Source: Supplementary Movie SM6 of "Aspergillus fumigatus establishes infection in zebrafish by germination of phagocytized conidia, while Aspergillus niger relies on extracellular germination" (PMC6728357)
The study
The authors inject fungal spores (conidia) into the hindbrain ventricle of living zebrafish embryos at about 30 hours post fertilization, and compare A. niger and A. fumigatus, and mutants of each lacking the cell wall sugar galactofuranose, in their encounters with innate immune cells.

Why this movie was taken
It follows immune cells in an embryo injected with A. niger ΔugmA, the galactofuranose-deficient mutant (standard dose 150 conidia). Green should be macrophages (probably Tg(mpeg1:EGFP)), or neutrophils (mpx:GFP) if the file is SM7. Red is the fungus, expressing a red fluorescent protein. Grey is brightfield. Single panel, confocal time-lapse of an anaesthetised, agarose-embedded embryo, 20x objective. The clock appears to be hours:minutes post infection; the frame count suggests about 2 min per distinct frame. No scale bar.

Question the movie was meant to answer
How do the labelled immune cells behave around the mutant conidia over time, and what happens to the conidia?

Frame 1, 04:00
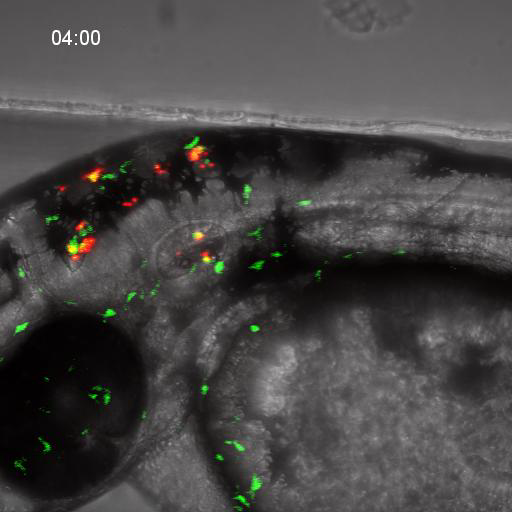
The system is the innate immune defence of a zebrafish embryo about 34 hours old, which has no adaptive immunity yet and depends on primitive phagocytes. In zebrafish these are specified in the lateral plate mesoderm, spread over the yolk and then enter the head (PMC8651297). The GFP cells are most likely macrophages: they are small, numerous and also lie over the eye, which mpeg1-positive microglial precursors colonise from about 30 hours (PMC8651297), whereas the companion neutrophil movie of the same mutant shows fewer, larger cells, almost none over the eye. In A. fumigatus infections, macrophages cluster around spores and hold back germination, while neutrophils mainly kill germinated fungus (PMC6091969). Galactofuranose is part of the fungal wall, so its loss may change surface stickiness and which sugars host receptors meet. The experiment tests whether phagocytes still find, take up and contain such spores.

At four hours the encounter is under way. RFP conidia lie as several compact clumps in the hindbrain ventricle, with a few more within or over the otic vesicle, so the inoculum is not confined to one pocket. No hyphae are visible. GFP cells touch the largest clumps, and the signals overlap at the front of the ventricle and at the otic vesicle, suggesting uptake, though cells stacked in depth would look the same. Other clumps have no adjoining phagocyte. Many GFP cells remain over the eye, yolk and ventral trunk, some elongated or branched, so only part of the population is engaged.

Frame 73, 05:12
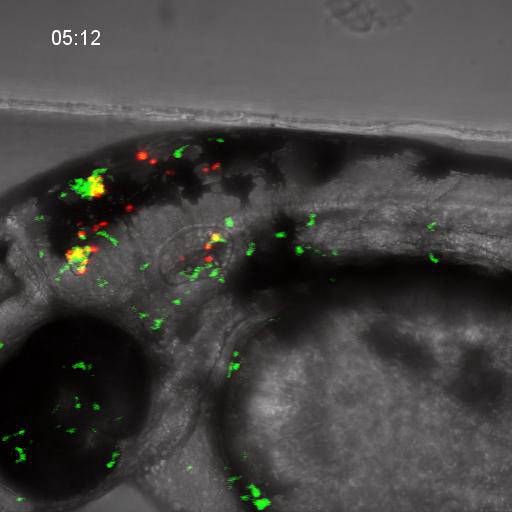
The phagocytes are gathering the conidia into fewer, larger aggregates, which points to active uptake and transport rather than passing contact. The dorsal clump, touched by a GFP cell at four hours, shifts forward along the ventricle with increasing signal overlap and by 04:36 appears to have joined the anterior clump. Spores and GFP travelling together argue for carriage by phagocytes more strongly than the earlier static overlap did, although ventricular fluid flow could contribute. More GFP cells then build up around this merged aggregate, probably drawn by fungal cues or signals from engaged cells. The lower anterior clump is also largely covered by GFP by 04:24 and stays put.

In the otic vesicle, a phagocyte splits a spore deposit. A thin GFP process spans the upper and lower spots by 05:06; at 05:10 a piece with about half the RFP of the lower spot slides dorsally along it, leaving the remainder bare by 05:12. One cell probably pulled off part of the load, although hand-over between two cells would look similar. Other GFP cells collect along the ventral edge.

Coverage remains incomplete: small conidial spots in the dorsal ventricle still lack GFP. No hyphae are visible, so germination is not evident, but spore killing cannot be judged.

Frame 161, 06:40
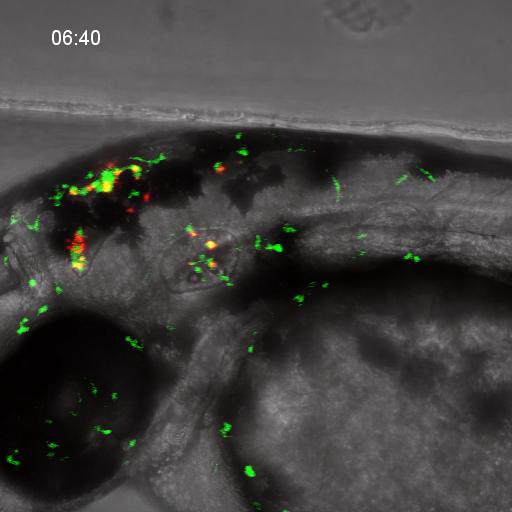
The phagocytes are extending their reach to conidia that were still bare, and the aggregates prove to be dynamic rather than permanent. The dorsal clump without GFP at 05:12 overlaps strongly by 05:40, consistent with uptake, and more GFP cells then gather there. Meanwhile the neighbouring compact aggregate loosens, and by 06:40 both form an elongated chain of GFP cells holding several separate conidial spots. Engaged cells are probably redistributing their loads or passing spores between them, though cells shifting in depth could contribute.

The lower anterior clump goes the other way: GFP coverage declines after 05:40, leaving RFP mostly uncovered above an overlapping base. Cells may have left, died or lost GFP; the frames cannot separate these.

In the ear, the piece taken from the lower spot reaches the upper spot by 05:16, moves on from about 05:28 beside a thin GFP strand, and by 06:08 lies at the vesicle's anterodorsal wall with GFP extending beyond it. Such a path makes carriage by a phagocyte likely. The upper spot keeps its own GFP, while the spores left in the lower spot are touched almost constantly but only partly covered. A few ventricular spots remain bare. No hyphae are evident, but spore viability is unknown.

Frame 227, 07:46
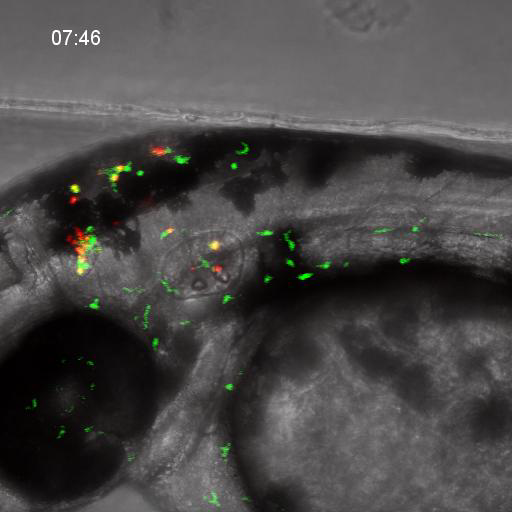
The phagocytes are now dispersing part of their fungal load. The dorsal chain of GFP cells and conidia stays together until about 06:52, then splits by 07:02 into an anterior and a more posterior group. By 07:46 it has become smaller, separated clusters, most still overlapping GFP. Because spores and GFP separate as units, loaded phagocytes probably crawled apart, although ventricular flow could help. At the otic vesicle, the piece carried to the anterodorsal wall moves to just in front of the ear, mainly between 07:08 and 07:20, staying beside GFP as expected of carriage, while the upper spot keeps its strong overlap and scarcely moves.

The lower anterior clump regains GFP by 06:52 and remains partly covered, so the earlier decline reflects fluctuating occupancy rather than lasting abandonment. Its uncovered upper part suggests that the clump exceeds what the attending cells can enclose.

Unengaged GFP cells keep changing position around the ear and trunk, consistent with patrol. Between 07:00 and 07:46 ventricular RFP is about a third below its level in the first ninety minutes, while the mostly bare lower otic spot keeps its brightness, so bleaching is an unlikely cause. Transport, movement in depth, overlying pigment and spore damage are indistinguishable. No hyphae are evident.

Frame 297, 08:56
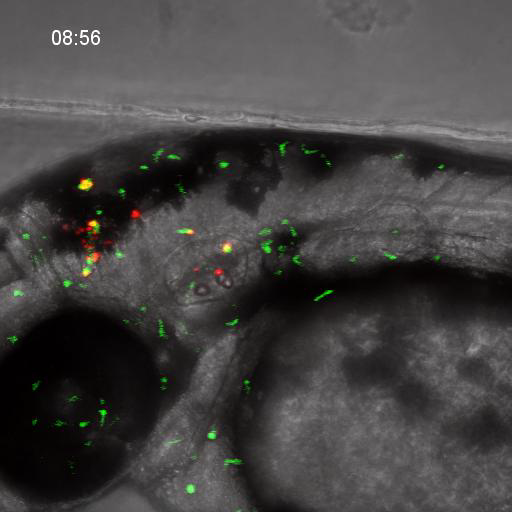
The phagocytes first concentrate around the lower anterior clump, then this aggregate comes apart. GFP overlap with the conidia increases and the clump stays compact until about 08:20. From 08:32 it loosens, and by 08:56 the conidia are spread dorsally as separate spots, several with little or no GFP. Loaded cells probably crawled apart with part of the load, but some spores may have been expelled or left behind by dying cells.

The dorsal clusters also rearrange: one remains as a compact, strongly overlapping body at the front, while many GFP cells nearby carry no visible RFP. A bare, bright clump appears at the ventricle's lower edge by 08:32 and persists, perhaps released by a phagocyte or brought into view from another depth.

Beside the ear, one GFP cell and its spore stay paired, supporting stable attachment or uptake, whereas spots near the otoliths remain largely bare. GFP cells also gather behind the ear without visible conidia, so fungal contact is not required there. No hyphae are evident.

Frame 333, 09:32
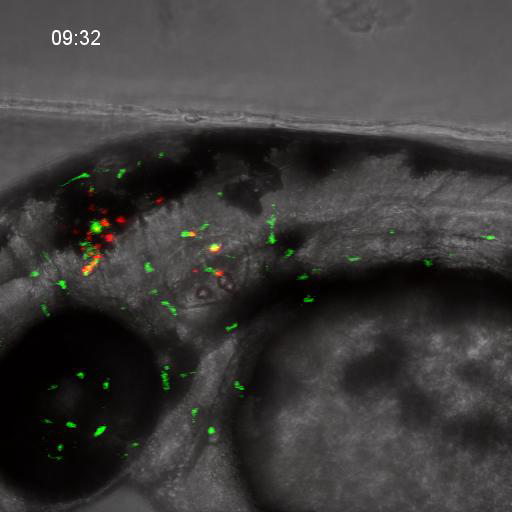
The phagocytes are working the lower anterior clump in brief visits, so its containment is unstable. GFP overlap contracts to the base by 09:08, peaks there as a compact mass at 09:14, and is largely gone at 09:20, when the conidia are mostly bare. By 09:26 a strong GFP signal occupies the middle of the group, and at 09:32 many spores around it remain uncovered. Probably cells swarm on, take some spores and leave, though changes in depth could add to such rapid swings.

The compact dorsal body shrinks from 09:08, appears mainly RFP at 09:20, and is not recognisable by 09:26. Its cells probably carried spores away or released them; killing cannot be inferred.

Near the otoliths, a GFP cell reaches the spots noted as bare by 09:08 and stays against one, so those spores are not simply inaccessible. The pair in front of the ear persists, a steadier association. The gathering behind the ear disperses without visible conidia, as expected of patrol. No hyphae are evident.

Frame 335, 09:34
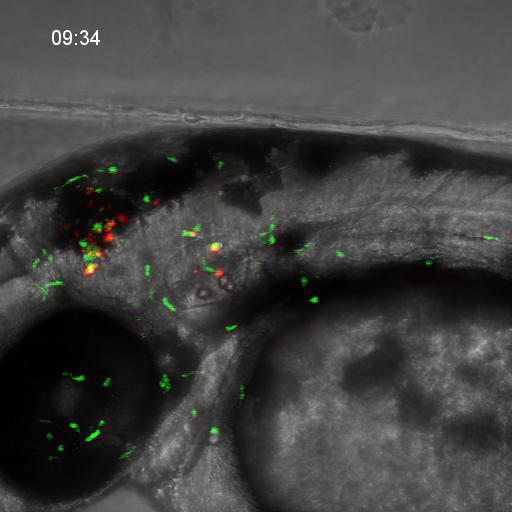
The phagocytes shift position around the lower anterior clump while most spores stay where they were, so over these two minutes it is mainly the cells that move, not their fungal load. The strong GFP signal in the middle of the group weakens and breaks up, and more GFP appears toward the base, where overlap with the conidia becomes more compact. This fits the brief visits noted before: cells probably probe spores without securing them, although movement in depth could alter the signal too. The upper conidia remain largely bare.

Farther back in the ventricle, a GFP cell now sits beside a previously isolated spore cluster, but contact alone does not show uptake. Near the otoliths, the attending cell extends a process away from its spore while remaining close to it, whereas the strongly overlapping otic spot and the pair in front of the ear hold steady, consistent with firmer attachment or uptake. Cells without visible spores continue moving behind the ear and near the yolk. No hyphae are evident.

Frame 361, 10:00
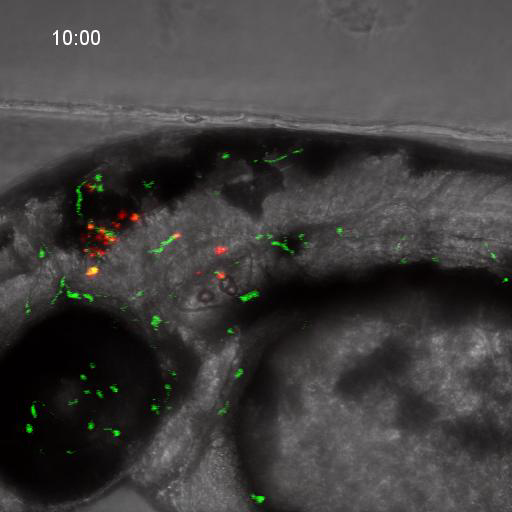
The conidia in the strongly overlapping otic spot abruptly lose their GFP partner. GFP is undiminished at 09:44, gone at 09:46 and still absent at 10:00, while the RFP stays in place at the same brightness. So the hold I called firmer at 09:34 was not permanent. No GFP cell appears within a few cell lengths to account for a departing phagocyte, so rapid lysis with loss of the reporter is the likeliest reading. Spore expulsion with escape out of the imaged depth remains possible, and the persisting RFP does not show that the spores are viable.

In front of the ear, a second GFP cell comes close to the pair from the ventral side between 09:44 and 09:54. By 09:58 the GFP forms one continuous line leading forward and ventrally, with the conidium at its trailing end, and by 10:00 the conidium has shifted forward. The newcomer may be pulling on the pair, although stretching of the original carrier cannot be excluded.

In the lower anterior clump, phagocytes concentrate mid-group at 09:44 to 09:48, overlap spreads through 09:56, then most spores are bare again by 10:00, except for a compact overlapping spot at the base. This is another brief visit. GFP cells without visible spores line the dorsal rim of the eye. No hyphae are evident.

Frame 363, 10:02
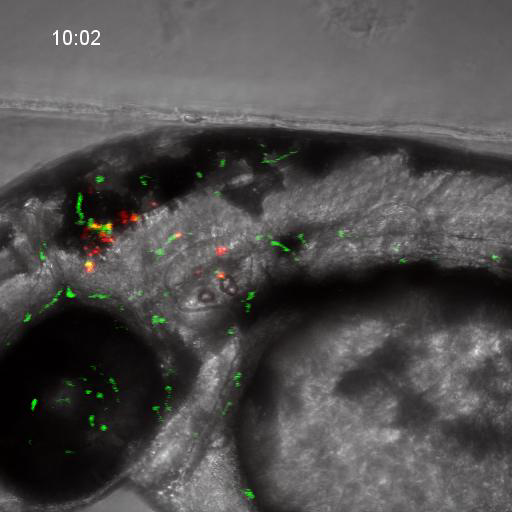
The phagocytes appear to re-engage the lower anterior clump, this time at its top, but the imaged depth also changes in this step. The brightfield sharpens abruptly and the motionless bare otic spot loses about a fifth of its RFP, so part of any gain or loss of overlap is not cell behaviour. GFP overlap becomes a strong band across the upper conidia, while most spores below stay bare. The elongated cell along the front of the ventricle now reaches down to this band, so it or a neighbour probably extended onto the spores. At the base, GFP covers only the upper part of the spot that overlapped almost completely at 10:00; a partial hold or the change of depth would both explain this.

In front of the ear, the conidium barely moves while the GFP line separates into a part beside the spore and a rounder part ventrally. This favours two cells that touched and parted over one cell thinning in its middle.

The otic spot that lost its GFP partner remains bare, making a momentary signal dropout less likely. No hyphae are evident.

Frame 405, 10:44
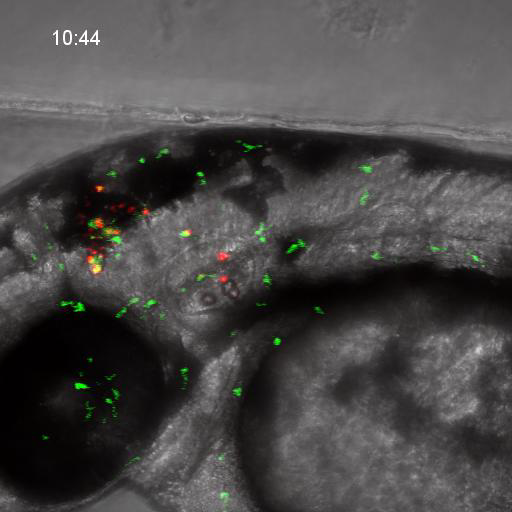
The phagocytes gather on the lower anterior clump again, then disperse within about 40 minutes. GFP spreads from the upper band through the middle by 10:16, with one branched cell reaching down toward the base. It packs into a dense mass at 10:30, then breaks into small patches among separate conidia by 10:44. The base spot fades to about a tenth of its RFP by 10:08 while sliding dorsally, and is back by 10:18; it probably left the imaged depth for a while, because spores destroyed would not return. It overlaps strongly from 10:24 onward, so its spores are probably held while others are visited briefly. A strongly overlapping spot appears dorsal to the clump by 10:08, consistent with carriage, but is mostly RFP later, so its carrier may have left or moved in depth.

In front of the ear, the ventral GFP part is gone by 10:08 while the spore keeps its partner, which is compact and strongly overlapping by 10:44. The second cell has thus moved on, and uptake by the first is better supported.

The abandoned otic spot stays bare, even as an elongated cell reaches toward the neighbouring spot from 10:24. Proximity thus does not ensure uptake. No hyphae are evident.

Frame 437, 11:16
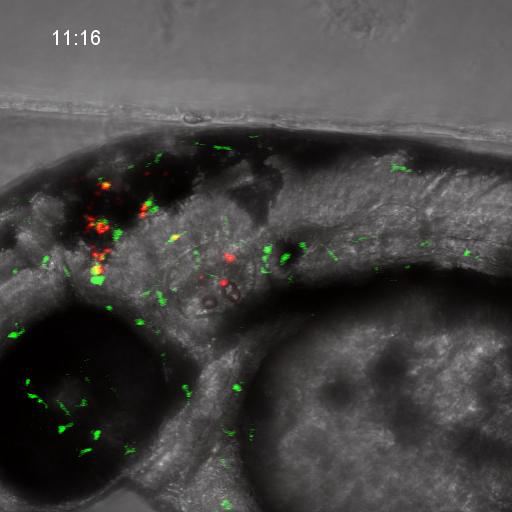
The phagocytes shift their effort to the base of the lower anterior clump, while the spores above are again visited only in passing. GFP cells crowd the middle at 10:48, and by 10:56 one stretches along the clump's side toward the base, where GFP and RFP form a rounded, strongly overlapping body. From 11:00 GFP bulges beyond the spores, and cells alternately spread beneath them and round up. By 11:16 compact GFP abuts the overlapping spot, while most middle spores are bare. Recruitment to an already loaded cell is probable, but fusion or complete enclosure cannot be judged.

In front of the ear, conidium and GFP overlap strongly and shift forward together; from 11:04 the cell elongates with the spore in its body, strengthening the case for uptake and carriage. Another phagocyte stays beside the cluster at the ventricle's lower edge from 11:00.

In the ear, the elongated cell withdraws by 11:04, leaving both bright spots bare. Their persistence shows no obvious clearance, though viability remains unknown. No hyphae are evident.

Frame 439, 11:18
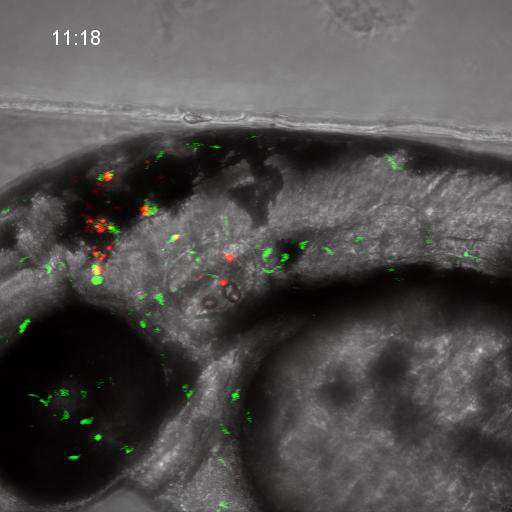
The phagocyte at the base of the lower anterior clump rounds up. Its lobed GFP mass becomes a smooth ball against the loaded spot, where GFP and RFP now lie more side by side, so enclosure there may be partial. Rounding could mean a pause in crawling, further uptake or early death, but the undimmed GFP argues against lysis so far. Most middle spores stay bare and in place while a neighbouring GFP cell shifts onto their rear edge.

The spot dorsal to the clump moves farther dorsally with GFP alongside, supporting carriage by a phagocyte, although fluid flow could help. The cluster at the ventricle's lower edge is now more compact against its GFP partner, so contact there has tightened. The pair in front of the ear holds steady.

Over the eye, GFP cells without visible spores keep changing position in two minutes, though a focus change in this step exaggerates it. At this age mpeg1-positive microglial precursors are colonising the optic cup in healthy embryos (PMC8651297), so these are probably macrophages on a developmental errand rather than responders to the fungus. Both otic spots remain bare, and no hyphae are evident.

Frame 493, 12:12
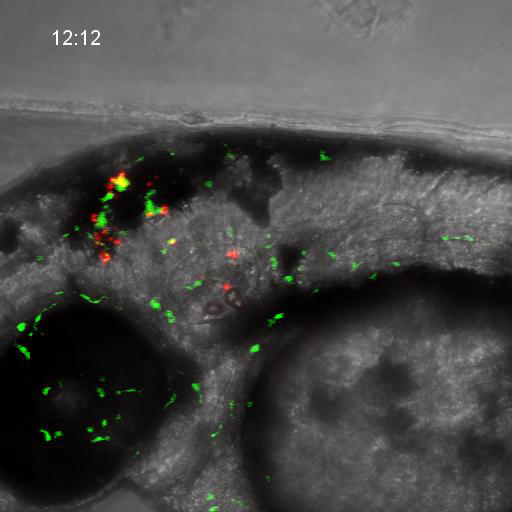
The phagocytes now concentrate on the dorsal aggregate and give up the base of the lower anterior clump. The rounded cell at the base stays beside its spot until 11:28, but by 11:36 elongated, branched GFP cells occupy that place and then move away ventrally. If one is the same cell, it had paused rather than begun to die, and it left without visible spores. The base spot keeps its overlap through 11:54 and is mostly RFP by 12:04, so a second cell probably held it, also temporarily.

Dorsally, a compact GFP cell joins the spore-loaded spot at 11:36. Both signals then enlarge together, and by 12:12 GFP patches link this aggregate to the lower clump, consistent with phagocytes delivering or pooling spores. GFP also expands around the cluster at the ventricle's lower edge.

The pair in front of the ear persists. An elongated cell approaches the lower otic spot at 11:44, then withdraws, leaving it bare. No hyphae are evident.

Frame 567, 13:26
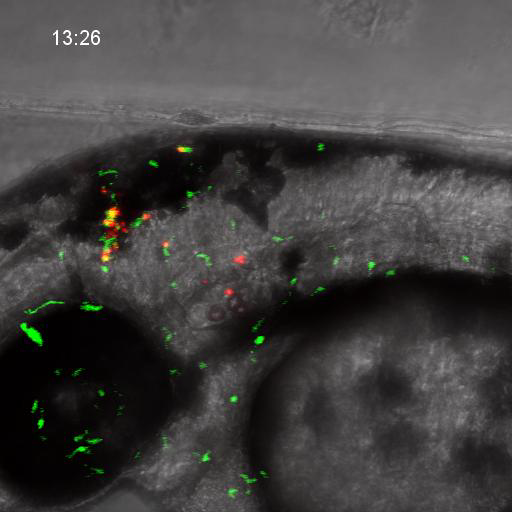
The phagocytes pull the dorsal aggregate back into the lower anterior clump, so spores are pooled again rather than cleared. From 12:12 to 13:00 the aggregate moves down, shrinks and loses overlap; by 13:26 most conidia form one compact column with patchy GFP, consistent with carriage and offloading, although ventricular flow could help.

I wrote that the base was given up, but that was brief: GFP overlaps it again by 12:24 and swells into a large rounded body by 13:00. Between 13:08 and 13:16 this body comes apart: its spores leave the base and RFP builds up farther dorsally in the column, while the GFP shrinks to small round patches left beneath. Loaded cells probably carried the spores up into the column; one of them may instead have died and fragmented, and these frames cannot tell.

At the ventricle roof, a conidial spot appears at 12:34, is bare at 12:36, gains GFP by 12:48 and keeps it, suggesting new capture. In front of the ear, the spore now sits at its partner's dorsal end with little overlap, which weakens the case for complete enclosure. Both otic spots stay bare, and no hyphae are evident.

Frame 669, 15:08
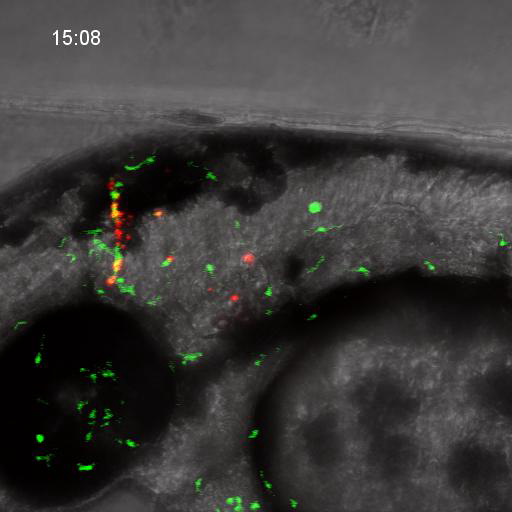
The phagocytes draw the pooled conidia back out into a line, reversing part of the gathering seen at 13:26. GFP stays concentrated at the column's two ends while the middle spores are largely bare. At the base, GFP stretches ventrally past the spores at 14:00, forms a strongly overlapping body by 14:34, then leaves RFP exposed at the tip as branched cells crowd around it. By 15:08 the base spores lie farther ventrally, more than the nearby tissue shifts, so pulling or carriage by phagocytes is probable. The line still consists of separate RFP spots, so its lengthening is not evidence of hyphal growth.

The roof spot has lost most of its overlap by 13:54 and fades out between 14:14 and about 14:34, so its capture gave no lasting fixed hold; carriage or movement in depth could explain this. In front of the ear, the pair persists, with overlap varying. Both otic spots remain bare, and the upper has kept the same area since 10:00, so it shows no swelling, the first step of germination. Behind the ear, a crawling GFP cell runs into a rounded one at about 14:56, after which the spherical body there has roughly twice the GFP; two overlapping cells are likely, engulfment of one by the other possible. No hyphae are evident.

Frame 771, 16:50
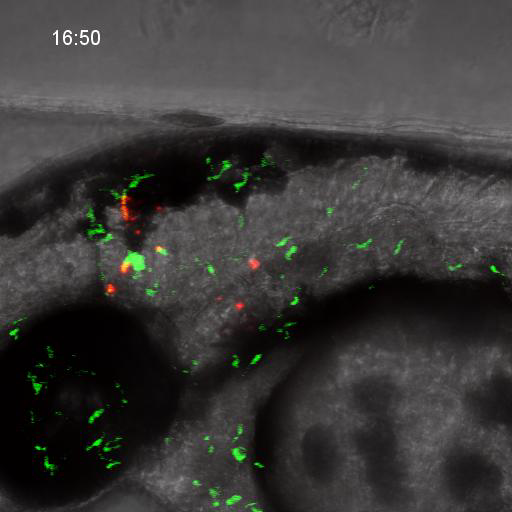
The phagocytes split the conidial line and settle into one lasting cluster near its base, in contrast to the brief visits before. By 15:42 a compact GFP body abuts the lower spores. It stays there and is larger by 16:50, so several cells have probably accumulated, although one spreading cell is possible. The spores overlap GFP mainly along one side, so this is firm contact rather than proven enclosure. Meanwhile the base tip separates and is mostly RFP. The upper spores compact with strong GFP overlap by 16:00, but are largely bare again at 16:50, while the middle ones thin out. Ventricular RFP falls by about a third over this interval, although the bare otic spots keep theirs. Carriage or sinking out of the imaged depth would do this as well as killing, which cannot be inferred.

In front of the ear, the pair moves dorsally while the otic spots drift ventrally, which supports active carriage over tissue shift. The spherical body behind the ear parts at 15:36 into a smaller round cell and one that crawls off, and its GFP is shared between them by 15:40. Separation of two touching cells is likeliest, division is possible, and death is not supported. Both otic spots remain bare, and no hyphae are evident.

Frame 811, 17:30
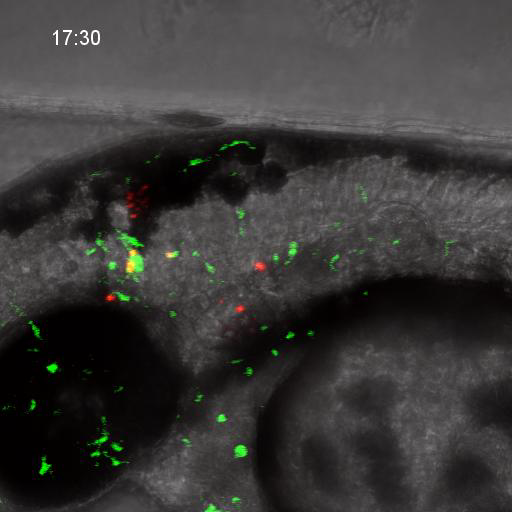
The phagocytes keep their hold on the cluster near the base of the conidial line, while the upper spores are left behind. The compact GFP body stays in place for the whole interval, and its conidia spread along its front edge with stronger overlap by 17:24, consistent with further uptake, though they still lie mainly on one side. At the base tip, a GFP cell arrives by 17:04 and remains beneath the spores without covering them. After 17:18 they shift ventrally more than the otic spots do, so the cell may be dragging them.

The upper conidia lose GFP by 17:04, then loosen into faint separate spots. Dispersal or a shift in depth explains this as well as spore damage would.

Between eye and yolk, a spherical GFP cell still shows the hollow centre it had at 16:50, and more rounded GFP cells lie ventral to it. Large vacuoles are a reasonable guess, perhaps from engulfed debris, since no RFP is visible; such cargo would fit macrophages.

Both otic spots remain bare, the upper unchanged in size. At 17:30 conidia persist without evident hyphae: containment is partial and clearance unproven, and without wild-type spores in this embryo neither can be attributed to galactofuranose loss.

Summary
The embryo's innate phagocytes (most likely macrophages) find conidia in the hindbrain ventricle and otic vesicle, gather and move them, but do not visibly clear them all. At 04:00, GFP cells already touch several clumps while many others lie elsewhere. By 05:12 the dorsal conidia appear to have joined the anterior clump, and in the ear a phagocyte pulls off about half of the lower spot and carries it out to the front of the ear by 07:20. Clusters disperse by 07:46 and 08:56, probably carried apart by loaded cells, although ventricular flow could help. GFP cover in the ventricle peaks near 05:30 and halves by 08:30. At 09:46 the upper otic spot loses its phagocyte within two minutes. From 09:08 to 11:16, phagocytes repeatedly swarm onto the lower anterior clump and leave within minutes. They pool spores dorsally by 12:12, return them to one column by 13:26 and draw that into a line by 15:08. From 15:42, GFP cells hold one cluster near the base until 17:30. Upper, otic and base-tip conidia remain largely bare then, without evident hyphae.

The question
The movie answers the first part fairly well and the second only partly. The phagocytes are recruited to mutant conidia, probably engulf some, and move them; the spores carried out of the ear from 05:10 to 07:20 are the best evidence. Contact is often reversible, as 09:08 to 09:32 and 10:44 show, but becomes lasting at one cluster from 15:42. Many conidia persist to 17:30, yet visible ventricular RFP halves by about 08:00 and ends below a third of its start, while bare otic spores keep their brightness, so bleaching is not the cause. Killing, transport, depth and overlying pigment could all contribute, and RFP does not report viability. Small size, high number and presence over the eye favour macrophages. In companion movies of single embryos, wild-type A. niger forms hyphae by about 12 hours despite macrophages, and the mutant forms outgrowths by 20 hours in an embryo treated to lack phagocytes (Pu.1 morphant). This suggests containment here, but one embryo of each cannot establish an effect of galactofuranose.

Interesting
1. The upper otic spot's GFP vanishes between 09:44 and 09:46 with RFP unchanged, and no departing cell is seen; the spores stay bare to the end. Lysis is the likeliest cause, and spores freed this way may attract little new uptake. The loss is clear, the cause moderately supported. Fast volumetric imaging with a death dye and a membrane reporter would settle it.

2. Bare conidia in the ear neither swell nor form hyphae from 10:00 to 17:30. Germination may therefore be limited by temperature, nutrients or earlier damage inside the lost phagocyte, since these spores had been held for almost six hours. Confidence is moderate, because short germ tubes could be missed. Recovering such spores for culture, beside never-engulfed ones, would test this.

3. Phagocytes switch from brief visits to a lasting cluster after 15:42. In A. fumigatus infection, macrophages form persistent clusters that restrain germination but also shelter spores (PMC6091969), so this may be the start of one. The persistence is clear, the interpretation speculative. Separately labelled macrophages and neutrophils, tracked individually, would reveal its composition and any spore transfer; wild-type spores imaged in parallel would show whether galactofuranose matters.

